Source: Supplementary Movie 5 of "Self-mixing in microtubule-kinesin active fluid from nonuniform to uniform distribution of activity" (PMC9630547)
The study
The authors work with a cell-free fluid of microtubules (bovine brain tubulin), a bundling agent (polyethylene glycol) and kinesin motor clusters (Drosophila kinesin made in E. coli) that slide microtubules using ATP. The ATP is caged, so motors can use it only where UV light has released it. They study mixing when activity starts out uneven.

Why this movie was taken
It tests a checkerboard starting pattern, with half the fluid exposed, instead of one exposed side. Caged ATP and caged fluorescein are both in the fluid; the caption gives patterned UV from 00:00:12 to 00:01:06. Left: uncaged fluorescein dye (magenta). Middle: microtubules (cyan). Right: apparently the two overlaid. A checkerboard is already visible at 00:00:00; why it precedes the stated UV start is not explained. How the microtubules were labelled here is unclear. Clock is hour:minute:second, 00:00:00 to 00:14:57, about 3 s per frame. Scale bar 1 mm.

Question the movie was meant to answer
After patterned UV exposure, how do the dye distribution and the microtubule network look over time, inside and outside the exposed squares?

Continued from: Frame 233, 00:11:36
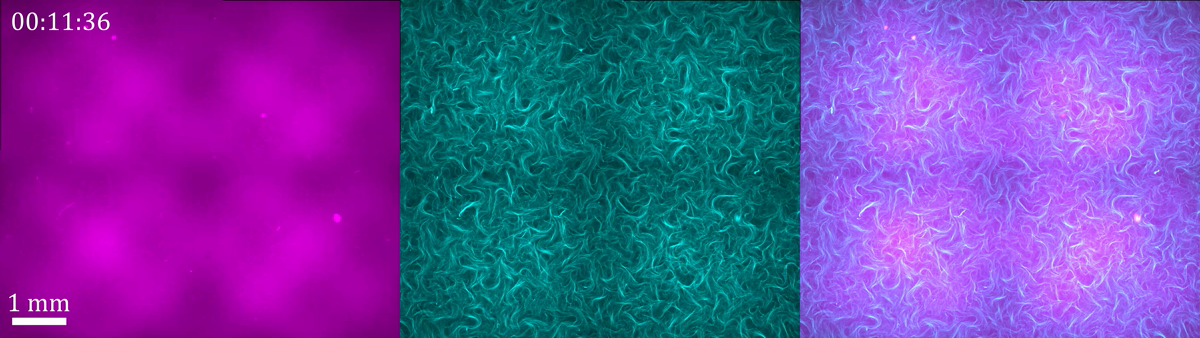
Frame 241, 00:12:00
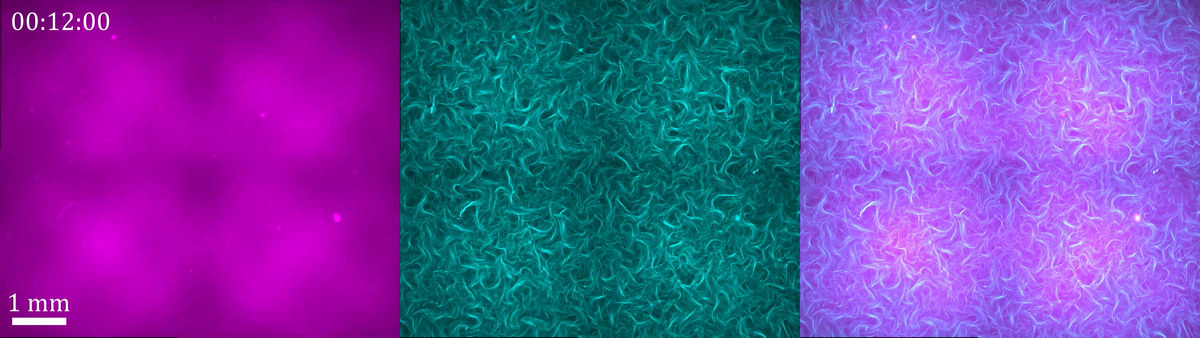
The motors keep the exposed squares in slow local turnover, and these 24 s add little. Exposed bundles shift by about 10 µm and many change curve, while most unexposed bundles shift by only 3-4 µm and keep their shapes. That fits kinesin still having usable ATP almost eleven minutes after the light went off, though not a vigorous flow.

The dye checkerboard is fainter again, near a tenth of its contrast at 00:01:39. The dim cross appears in both dye and microtubules, so it is optical. Yet within a single brighter region between its arms, the dye still forms two faint diagonal lobes about a millimetre apart, like neighbouring exposed squares, and the microtubules show no matching pair. A weak real fluorescein gradient therefore survives. Bundle texture has evened out while the dye has not quite done so, but bundle movement remains the most uneven of the three: it still reproduces the original checkerboard.

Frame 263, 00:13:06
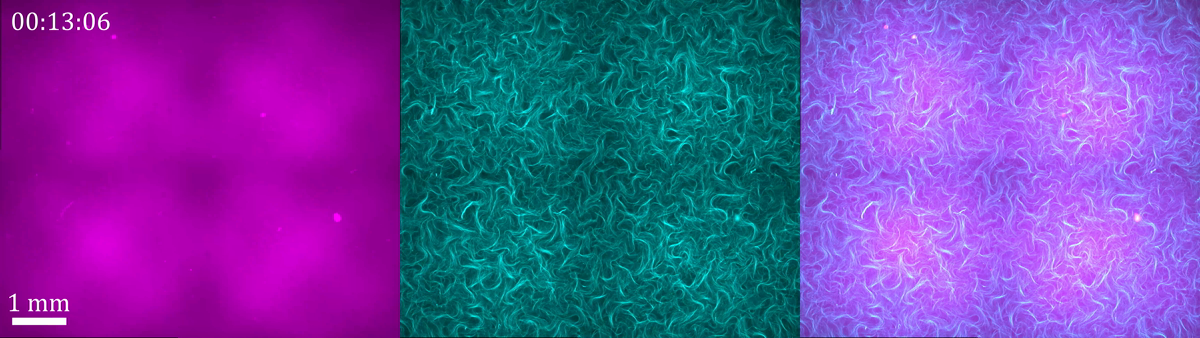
The motors are still remodelling the exposed squares almost twelve minutes after the light went off. Over these 66 s their bundles bend into new curves, lose their loops or open small gaps, and little of the starting pattern survives. The larger arches and hooks that can be followed from start to finish lie mostly in the unexposed squares, where bundles drift by only about 10 µm in this time, or under 0.2 µm/s. Exposed bundles move at roughly 0.5 µm/s and hold a given arrangement for about 45 s.

Such motion can account for the weak mixing. Steps of that speed and persistence would stir like a diffusion coefficient of order 10 µm²/s, far below the nearly 200 µm²/s at which the dye is actually spreading. Bundles would therefore add little to what diffusion already does, although fluid between bundles could move faster than the bundles themselves. The faint diagonal lobes of dye remain in register, with the checkerboard below a tenth of its contrast at 00:01:39 once compression steps are allowed for. The exposed squares show no clear slowing, so their fuel is not obviously running out.

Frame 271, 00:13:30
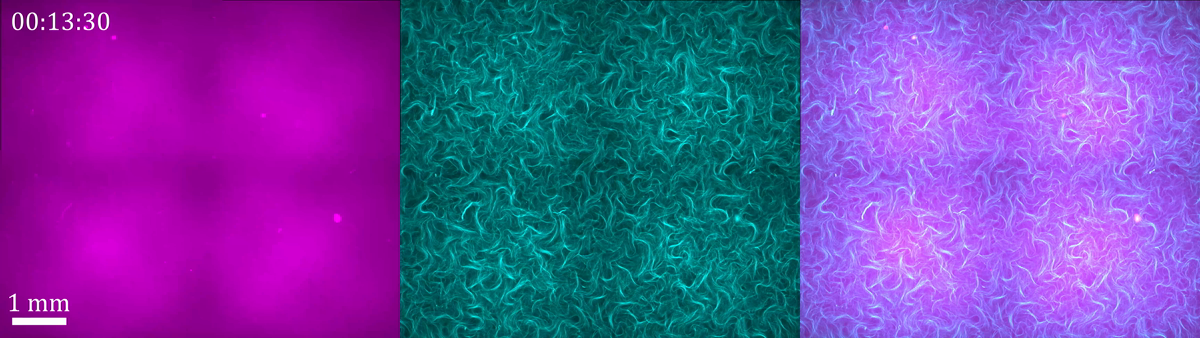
The motors keep the exposed squares in slow local turnover, and 24 s adds little. Exposed bundles shift by about 10 µm and several take new curves, while nearly every bundle in the unexposed squares can be recognised from start to finish with only slight bends. Kinesin is probably still working on the remaining ATP in both, but several times faster where the UV fell.

The dye checkerboard is fainter again, at about 8% of its contrast at 00:01:39, and the diagonal lobes are barely visible. At the rate for fluorescein in pure water, a 1 mm checkerboard should by now have lost over 99% of its contrast, so the dye is spreading at about half that rate. The same steady fraction has gone each minute since the unexposed squares were still quiet, so the spread of bundling has not detectably sped up mixing.

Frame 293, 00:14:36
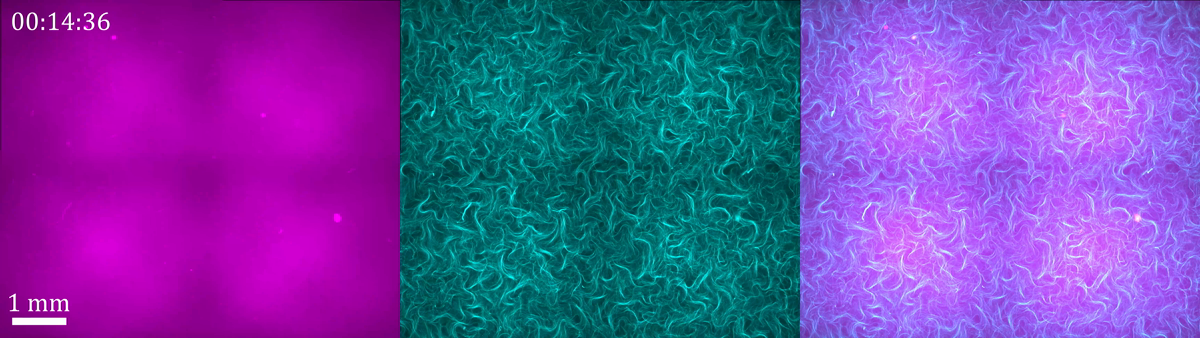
The motors are still reshaping the exposed squares more than thirteen minutes after the light went off, so usable ATP remains. Over these 66 s their bundles take mostly new curves, while in the unexposed squares the large arches and hooks stay recognisable and open, tighten or shift only slightly. Kinesin without ATP binds microtubules tightly and cross-links them, stiffening such gels (PMC9617906), so continued bending argues against exhausted fuel. The same effect could explain the slow squares, if many of their motors are acting as cross-links. The exposed pace is at most slightly slower than in the last few minutes.

The fluorescein's faint lobes are now hard to separate by eye from uneven illumination, and compression hides small changes over this interval, so I would not rest a mixing rate on their survival. The firmer result is that three patterns fade at different rates. Bundle texture became similar everywhere by about 00:07, the dye checkerboard has faded steadily to under a tenth, and the checkerboard of bundle motion is still plain. No large-scale flow visibly folded the dye.

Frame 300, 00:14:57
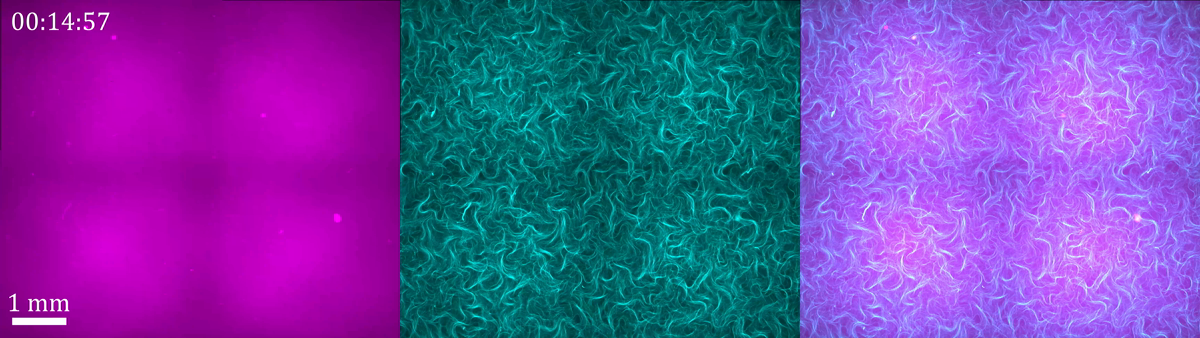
The network ends the movie in the same state: gentle turnover in the exposed squares and near stillness in the others. Over these 21 s finer bundles in the exposed squares shift or bend slightly, while the arches and hooks of the unexposed squares keep their shapes. The dye checkerboard ends at about 6% of its contrast at 00:01:39, close to uniform.

Overall, UV set where bundles first buckled, and the texture difference was short-lived: the network came to look alike everywhere while the dye still marked the squares. The difference in movement was not. Exposed bundles kept moving at about 0.5 µm/s and unexposed ones several times more slowly, to the end. ATP diffusing from next door, with perhaps some released by scattered light, probably drove the inward spread of wrinkling, but it did not make the two regions equal within 15 minutes. Small molecules should by now be nearly level, so a lasting difference in the network itself, or a sharp response to a small ATP difference, is more likely than a large shortage of fuel. Motors remodelled bundles locally without visible flow carrying fluid from square to square.

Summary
Kinesin clusters spend ATP to slide microtubules bundled by polyethylene glycol; UV sets where that fuel first appears. Before exposure (00:00:00) the network was smooth and showed no sign of activity. Saturation hid the exposed squares until the light went off. By 00:01:39 fine wrinkles marked these squares, growing by 00:03:03 into thick, sinuous folds while the unexposed centres stayed smooth. Sliding probably lengthened the bundles until they buckled. Wrinkling then spread inward from the borders, and by 00:05:36 curved bundles filled every square, probably because ATP diffused in. From about 00:07:06 bundle contrast was similar everywhere, but motion was not: to the end, exposed squares replaced their bundle pattern in about 45 s, with bundles moving near 0.5 µm/s, while unexposed squares took three minutes or more and moved several times more slowly. Fluorescein filled the unexposed squares smoothly, its checkerboard losing about a fifth of its contrast per minute, to about 14% at 00:10:30 and 6% at 00:14:57. The broad dim cross that remains is uneven illumination.

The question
The movie answers this clearly for the pattern, partly for the mechanism. Inside exposed squares, dye began bright and faded while microtubules buckled (00:03:03), then broke into disordered, steadily moving bundles (00:05:36). Outside, dye rose gradually; microtubules stayed smooth at first, then formed bundles that looked similar, and later slightly bolder, but scarcely moved. The activity checkerboard therefore outlasts both the texture and the dye checkerboards. No folds or plumes appear, so coherent flow between squares is unlikely. The dye's effective spreading, nearly 200 µm²/s, is about half that in water and similar to a rough estimate from the inactive fluid in another movie of this study, so stirring adds little that can be detected. A matched inactive checkerboard is missing, and ATP is never seen.

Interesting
1. Bundle motion kept the UV pattern after the dye had nearly levelled. The difference is clear; its cause is open. Unexposed motors may act as cross-links below a threshold of ATP, bundles that formed under scarce fuel may be stiffer, or UV may have loosened the exposed network. Test: give a late, uniform UV dose and see whether the slow squares speed up; expose a fluid with ordinary ATP to the same pattern; image an ATP sensor.

2. Early folds ran in nearly the same direction in almost every exposed square, 0.15-0.25 mm apart. This suggests a bending instability in a network aligned during loading, as known for aligned gels of this kind (PMC9617906, PMC10165807). Fairly sure of spacing and direction, less of the cause. Test: rotate the loading direction, then vary motor concentration and chamber height.

3. Unexposed squares ended with slightly bolder bundles and a few per cent more microtubule signal than exposed ones. Slow driving may let bundles merge without breaking; in another movie of this study, the slowly advancing edge of activity also carries coarse, bright bundles. Low confidence. Test: compare bundle length and speed at several uniform ATP levels, with and without ATP regeneration.

